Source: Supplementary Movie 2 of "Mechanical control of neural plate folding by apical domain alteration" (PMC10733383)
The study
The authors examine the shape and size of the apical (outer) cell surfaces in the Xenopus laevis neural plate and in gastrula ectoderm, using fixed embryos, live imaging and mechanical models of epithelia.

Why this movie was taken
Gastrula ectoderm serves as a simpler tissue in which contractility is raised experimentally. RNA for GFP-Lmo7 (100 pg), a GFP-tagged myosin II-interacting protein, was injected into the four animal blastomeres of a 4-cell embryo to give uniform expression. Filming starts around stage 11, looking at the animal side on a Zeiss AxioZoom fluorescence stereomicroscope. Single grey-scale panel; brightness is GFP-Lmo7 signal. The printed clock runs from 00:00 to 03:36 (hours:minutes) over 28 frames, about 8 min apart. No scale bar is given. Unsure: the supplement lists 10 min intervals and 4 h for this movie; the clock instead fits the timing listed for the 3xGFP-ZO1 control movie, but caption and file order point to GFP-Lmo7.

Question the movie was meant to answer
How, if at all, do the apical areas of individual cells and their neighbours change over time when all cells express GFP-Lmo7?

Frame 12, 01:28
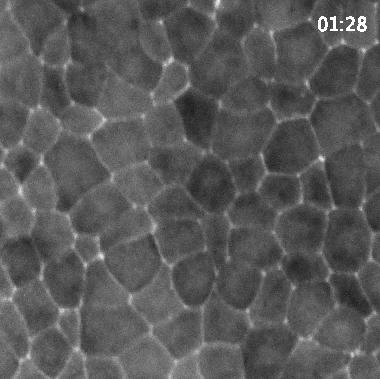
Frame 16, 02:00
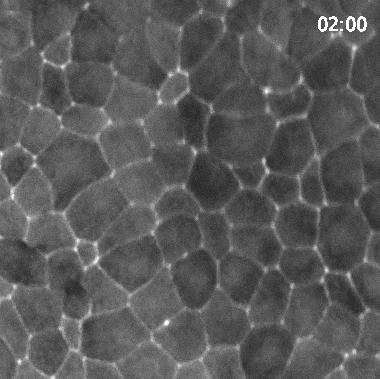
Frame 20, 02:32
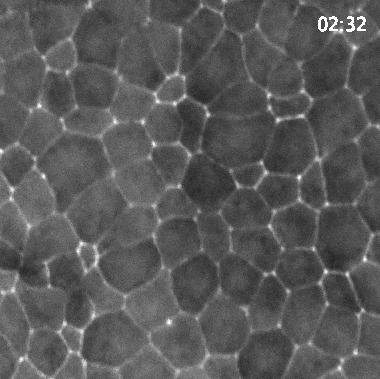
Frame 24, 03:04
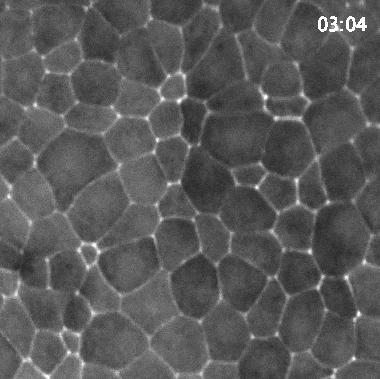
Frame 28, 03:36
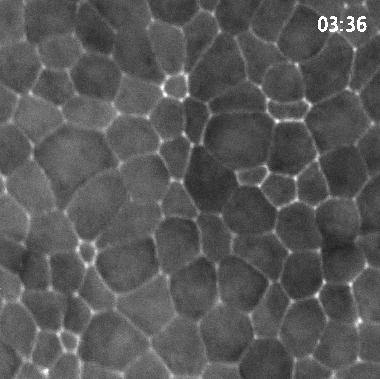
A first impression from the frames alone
GFP-Lmo7 rim appears to keep brightening and rounding after the cell's area has nearly stopped falling. Frames: from 02:32 to 03:36 the compact cell loses little area, yet its rim looks thicker and brighter, with beads at vertices, and its outline becomes nearly circular by 03:28. Passive concentration requires a shortening perimeter, so enrichment during a near-plateau would favour continuing recruitment. Inference: junctional Lmo7 may report rising tension held against neighbour resistance, rather than contraction speed. Focus also varies, and tilted junctions could thicken the rim.

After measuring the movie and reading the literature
Shrinking cells' rims brighten, with no plateau effect
In frog embryo skin, outlines of shrinking cells grow brighter roughly as expected if label is packed into a shorter outline; one of two candidate cells gained a little extra late, but it was still shrinking and cells that were not shrinking gained similarly.

Lmo7 binds myosin II and promotes apical constriction, so a rim that kept gaining GFP-Lmo7 after the cell stopped shrinking might mark a tense, stalled junction. The decisive tests cannot be run here: there is no membrane marker in these cells, no z-stack, no turnover and no rim-cutting data. Tension and recruitment are therefore untested; only areas and rim intensities are seen.

Two cells fit the note. Fig. 5 and Supp. Fig. 8 show that the movie is GFP-Lmo7. In cell A, late signal per length rises 21% and total signal 12%, but the cell is still losing 2.5% of its area per frame, its rim does not widen and it hardly rounds. Cell B is closer to a plateau, and its rim does not brighten. So brightening holds in 1 of 2 cells and enrichment at a plateau in neither.

Some measurements go against simple packing. Cell A's late total rises faster than its surroundings (p=0.004-0.006), though not relative to 16 other cells' rims (p=0.11) and not over frames 16-28 with the local reference (p=0.94). Cell 16 also gains. Early totals rise in A and B with some references. In the other direction, field-normalised slopes for five contracting cells are shallower than packing predicts, and normalised ZO1 totals fall in 4 of 4 cells. Label is not strictly conserved.

Packing nevertheless explains most of the pattern. Raw log slopes of density on perimeter lie near -1 in 5 of 7 cells. Over 21 cells, area loss predicts density (rho -0.81) but not total (rho 0.05). A simulated fixed-total rim passes the same measurement with constant total. GFP-ZO1 rims in 4 of 4 shrinking cells of Movies 4 and 5 also brighten, with raw slopes of -0.72 to -0.91. Late gain does not track constriction: 2 of 9 shrinkers gain, 2 of 9 lose, and 5 of 12 non-shrinking cells gain. That favours local focus or brightness change over contraction-linked recruitment, without excluding a small real gain in A and 16.

The source plots areas only; I found no Lmo7 rim kinetics. The nearest paper opened reports junctional actin rising as apical area falls in live Xenopus neural plate (PMC9010020). The original Lmo7 paper could not be opened. What is left as new is a GFP-Lmo7 instance of a familiar relation, from one embryo, with an unresolved residue. I score it low.

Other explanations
1. Real extra GFP-Lmo7 in cell A during slow late shrinkage (about 20%). For: +12% total, edges and beads alike, survives a local reference. Against: absent in B and in cell 10 (total -12%); vanishes over frames 16-28 with the local reference; 5 of 12 non-shrinking cells gain too.
2. Local focus or tilt change (about 20% as main cause; likely a contributor). For: A's local junction reference rises from 13 to 20 by frame 23 and falls to 17.5 by frame 28, and the field peaks near frames 22-25; rims near A (cells 1, 2, 15, 16, 32) have a median density ratio of 1.11. Against: A's rim stays bright while its surroundings dim after frame 24; rim width is unchanged. Some reference rims are shared with A or with each other.
3. Lmo7 reports tension against neighbour resistance (under 5%). Nothing here measures tension; the plateau cell B shows no rise.
4. Global bleaching or display scaling: median background is 86 in both frame 20 and frame 28, and cannot give a rise in A with none in B.

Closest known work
Nearest opened: PMC9010020 (Baldwin 2022, passages): live Xenopus neural plate, strong negative correlation of apical area with mean junctional and medial actin; N-cadherin rises anteriorly, falls posteriorly. Same: junction signal rises as area falls. Differs: other proteins, mean intensities, and no total-versus-perimeter or plateau test seen in the passages read. What is left as new is only the GFP-Lmo7 case with totals.
PMC10733383 (source, opened by passages): same cells, areas only; shorter junctions have more F-actin in fixed tissue.
PMC12448316 (Mrtfa 2025, passages): Xenopus ectoderm, actin and Tricellulin shift from tricellular to bicellular junctions; different inducer, fixed.
PMC10171865 (mouse, passages): anisotropic junctional proteins in constricting cells; no total-versus-perimeter test seen.
PMC9188752 (original Lmo7 paper): could not be opened, so Lmo7 precedent is unchecked.
PMC4661603, PMC6291457: abstracts only; leads.

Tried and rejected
First contour seeds traced neighbouring cells, discarded. Whole-field watershed lost real junctions, replaced. Of 33 seeded cells, 12 with poor outlines were excluded, leaving 21. Cell A's contour cut inside its lower-left edge in some frames before 16, so its frames 8-20 values are weak. First Movie 4 tracking failed; it was redone and the overlays follow the cell, but its final-frame perimeter (185 px after about 160) looks wrong and is included in that slope. The Movie 5 left cell abuts a bright small neighbour. The 16-cell reference contains some shrinking cells. Bands of 2, 3 and 4 px agree. My first draft called A's excess non-significant; the local reference contradicts that and the claim was withdrawn.

